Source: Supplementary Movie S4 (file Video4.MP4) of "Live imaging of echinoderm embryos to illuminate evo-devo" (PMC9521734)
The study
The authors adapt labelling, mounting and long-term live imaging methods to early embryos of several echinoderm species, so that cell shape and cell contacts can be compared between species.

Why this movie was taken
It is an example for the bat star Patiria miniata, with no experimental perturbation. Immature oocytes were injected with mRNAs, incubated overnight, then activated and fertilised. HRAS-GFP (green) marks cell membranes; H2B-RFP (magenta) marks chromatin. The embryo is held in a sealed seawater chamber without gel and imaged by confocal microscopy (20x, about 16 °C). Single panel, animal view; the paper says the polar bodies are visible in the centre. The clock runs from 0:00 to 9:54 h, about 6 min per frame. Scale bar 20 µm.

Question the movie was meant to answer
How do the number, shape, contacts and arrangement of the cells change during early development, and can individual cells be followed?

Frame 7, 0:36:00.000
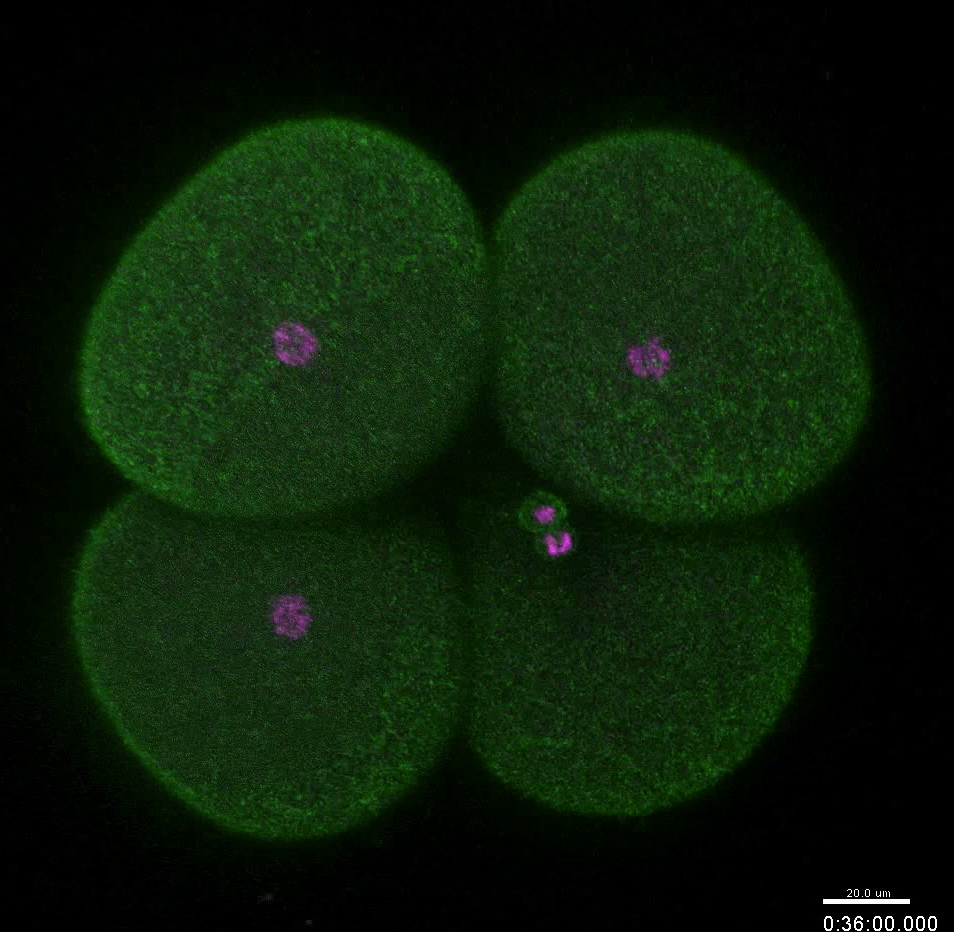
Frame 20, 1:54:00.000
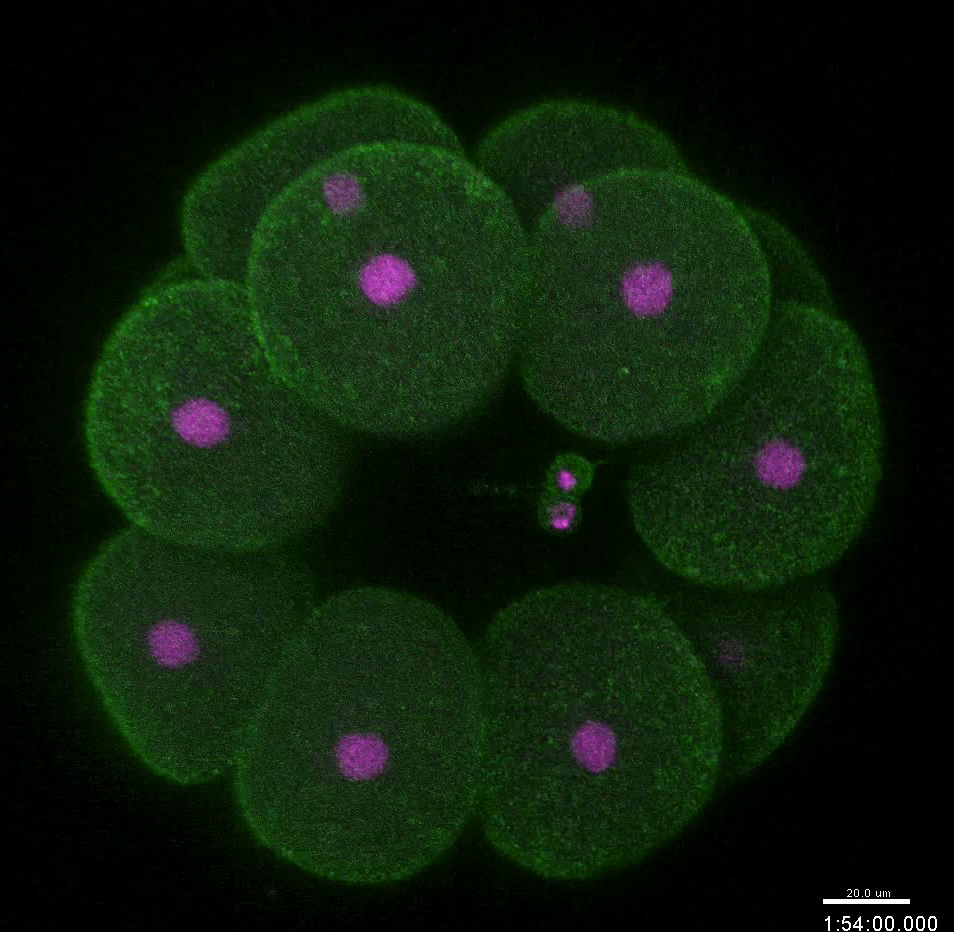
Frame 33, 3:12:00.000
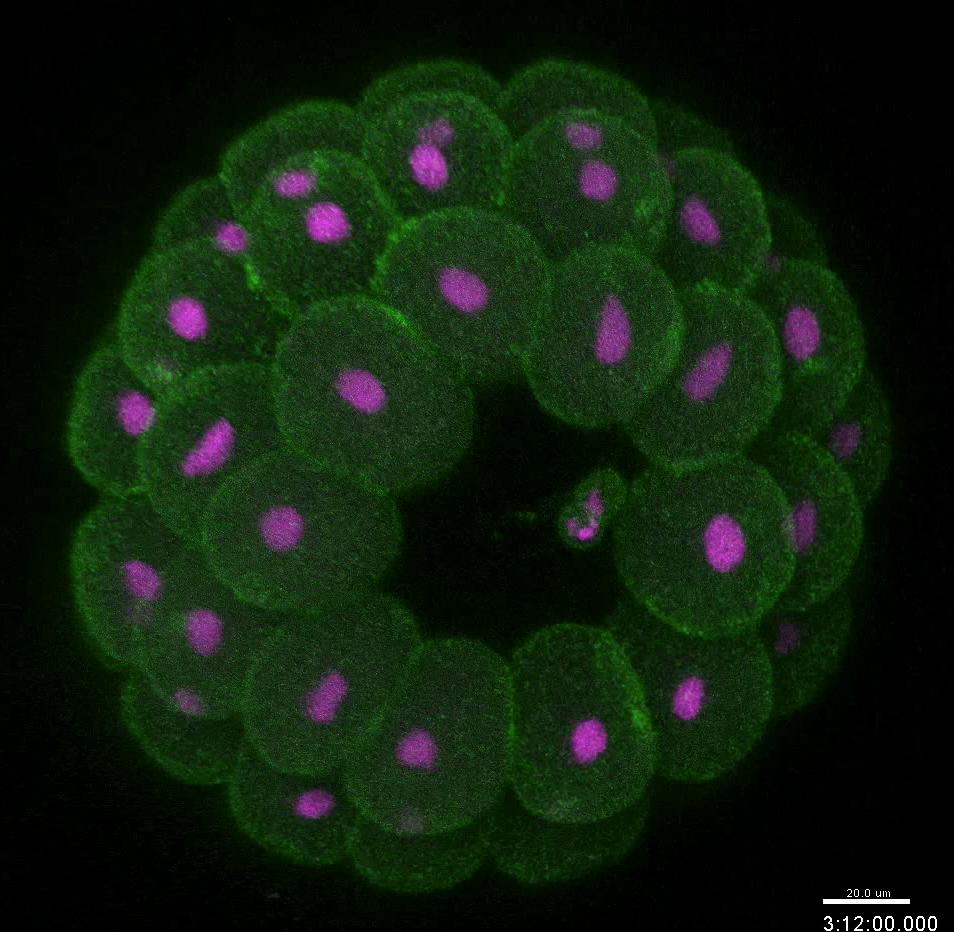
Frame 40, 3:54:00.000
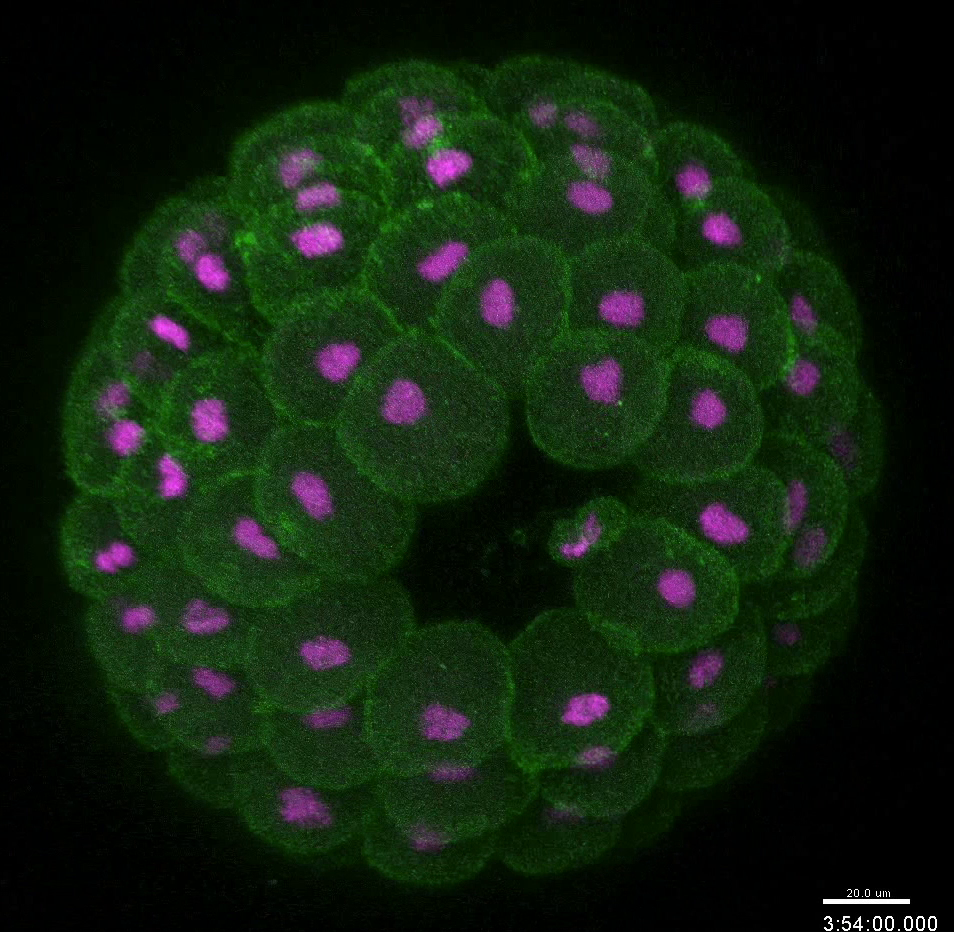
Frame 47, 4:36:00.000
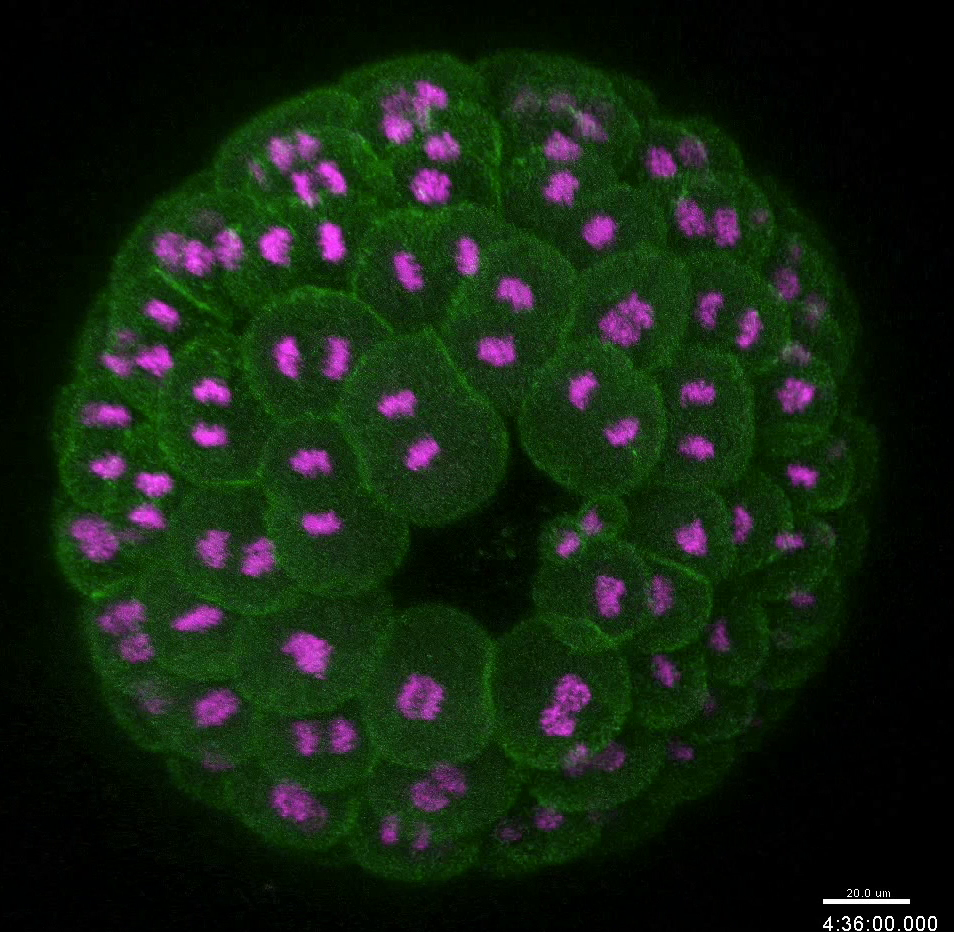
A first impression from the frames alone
The early and late mitotic territories may be clones of the two sister blastomeres made on the polar-body side at second cleavage. The persistent early patch and the late flank lie on opposite sides of the polar bodies, roughly over the quadrants of the two four-cell blastomeres descended from the polar-body-bearing cell. The embryo does not visibly turn in this view, and rim cells keep their angular positions while they can be followed. Timing could therefore be partitioned by the second cleavage plane, for example by unequal inheritance of maternal regulators or cytoplasm. The regional order is seen; the clonal match is inferred from position.

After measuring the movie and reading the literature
Late division timing partly follows early cell families
In one bat star embryo, 13 of the 15 timed cells in one early family were among the latest to divide in the tenth round and 10 of the 11 in another were among the earliest, but these are parts of two four-cell families, so the second cleavage is not shown to set the timing.

A sea star embryo divides nearly in step at first and later drifts out of step. The first reader saw that late in this film one side of the polar bodies divides early and the other late, and proposed that these are the families of two sister cells made at the second cleavage. What could not be tested comes first: there is one embryo, no true cell volumes, and no lineage label that separates ancestry from place.

The order is real. In the tenth round the lower right enters mitosis first, with a group left of the polar bodies, while nuclei on the right are still round. The layout returns in the eleventh round.

I assigned the 16-cell-stage nuclei to four quadrants and followed them automatically. Families stay as coherent sectors, and outer nuclei turn only about four degrees. The early patch lies in LR and the late flank in UR, the two sisters on the polar-body side. Few rotations of the clone map fit as well, 0-5 of 71, though these rotations are not independent.

The four-cell reading does not follow. Every timed LR nucleus comes from one 16-cell daughter; the other was lost at the edge. UR's delay is carried by one daughter, with 13 of its 15 timed nuclei among the latest in the tenth round and 15 of 24 in the eleventh; the other UR families are on average not clearly late. UL supplies 25 of the 44 earliest nuclei in the tenth round. Crossing a quadrant border changes timing about as much as crossing a family border inside a quadrant, and one UR-LR comparison reverses at another threshold. The ninth round shows no quadrant effect.

Size and position remain strong rivals. Larger cells enter earlier. Position plus area fits about as well as quadrants plus area. A family effect survives correction for projected area, but that correction is weak near the edge. Early mothers have early daughters (rho 0.71, 173 daughters), which is expected from ancestry or from staying in one place.

The source paper shows clone-coloured cells but no timing by clone in the passages read. The nearest paper, on lineage and cell size in this species, gives none in the passages read. No other movie tests it. Verdict: observation confirmed; four-cell clonal cause not shown; a finer family pattern is possible and confounded with size and place. A lineage label in several embryos, with volumes, would decide.

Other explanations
1. Second-cleavage partition as claimed (0.10). For: the left edge of the late flank lies on the UL/UR border, step +17.3 +/- 6.1 min, n=18 pairs, in the eleventh round. Against: +7.5 +/- 8.6, n=8, in the tenth; the UR-to-LR step is -15.6 (n=5) and -12.0 (n=11) but +2.6 +/- 6.3 (n=7) at the higher threshold in the eleventh; UR splits by sub-family; UL holds the other early group; no ninth-round effect. In the eighth round quadrants fit well (eta2 0.26, 1 of 71 rotations), but because LL is late by 3.8 min, less than one frame, with only 3 LR nuclei; peak timing there puts LR late, not early.
2. Size / nucleus-to-cytoplasm ratio and 3. position, axis signal or closing of the animal gap, alone or together (0.40). For size: larger projected area goes with earlier entry (rho -0.38, -0.50; within UL -0.44, -0.60), weakly or not in other quadrants in the tenth; LR cells look largest. For position: quadratic surface 0.19 and 0.16, about equal to quadrants at 0.22 and 0.17. Against: family effect remains after area; LR had the smallest projected area at four cells (80,418 px v 113,667-146,277; hand-cut), opposite to a simple size rule. The area correction is poor near the edge, where LR lies.
4. Imaging artefact: unlikely. Round interphase nuclei and metaphases are seen side by side and in-plane turning is small; the dim lower-right edge does weaken LR size and tracking.

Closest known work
Nearest: PMC9380389 (opened, passages), P. miniata lineage tracing. Same species and early blastomeres; cell-size differences at 4-16 cells, first and second cleavage random to the dorsoventral axis. It differs in that the passages read give no late division times by clone. PMC11112164 (opened, passages): sea star mitotic waves at 128-512 cells described as synchronous, and late animal-pole closure; no clone timing in the passages read. Left as new: only the overlap, in one embryo, of LR.b with early and UR.tr with late entry in rounds ten and eleven. PMC3131289 (medaka, asynchrony and diverging volumes) and PMC5319837 (ascidian, lineage-linked asynchrony): abstracts only. Loss of synchrony near the midblastula transition is established knowledge.

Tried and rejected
First detector double-counted nuclei, replaced. Peak-intensity timing was noisy, replaced by entry thresholds at two levels. Automatic four-cell areas failed, replaced by hand-cut lines. LR.r was lost and some lower-edge nuclei are unlabelled. Whole-UR lateness and a special role for quadrant borders were tested and not upheld. My earlier wording that LR as a whole is early was too wide and is withdrawn.

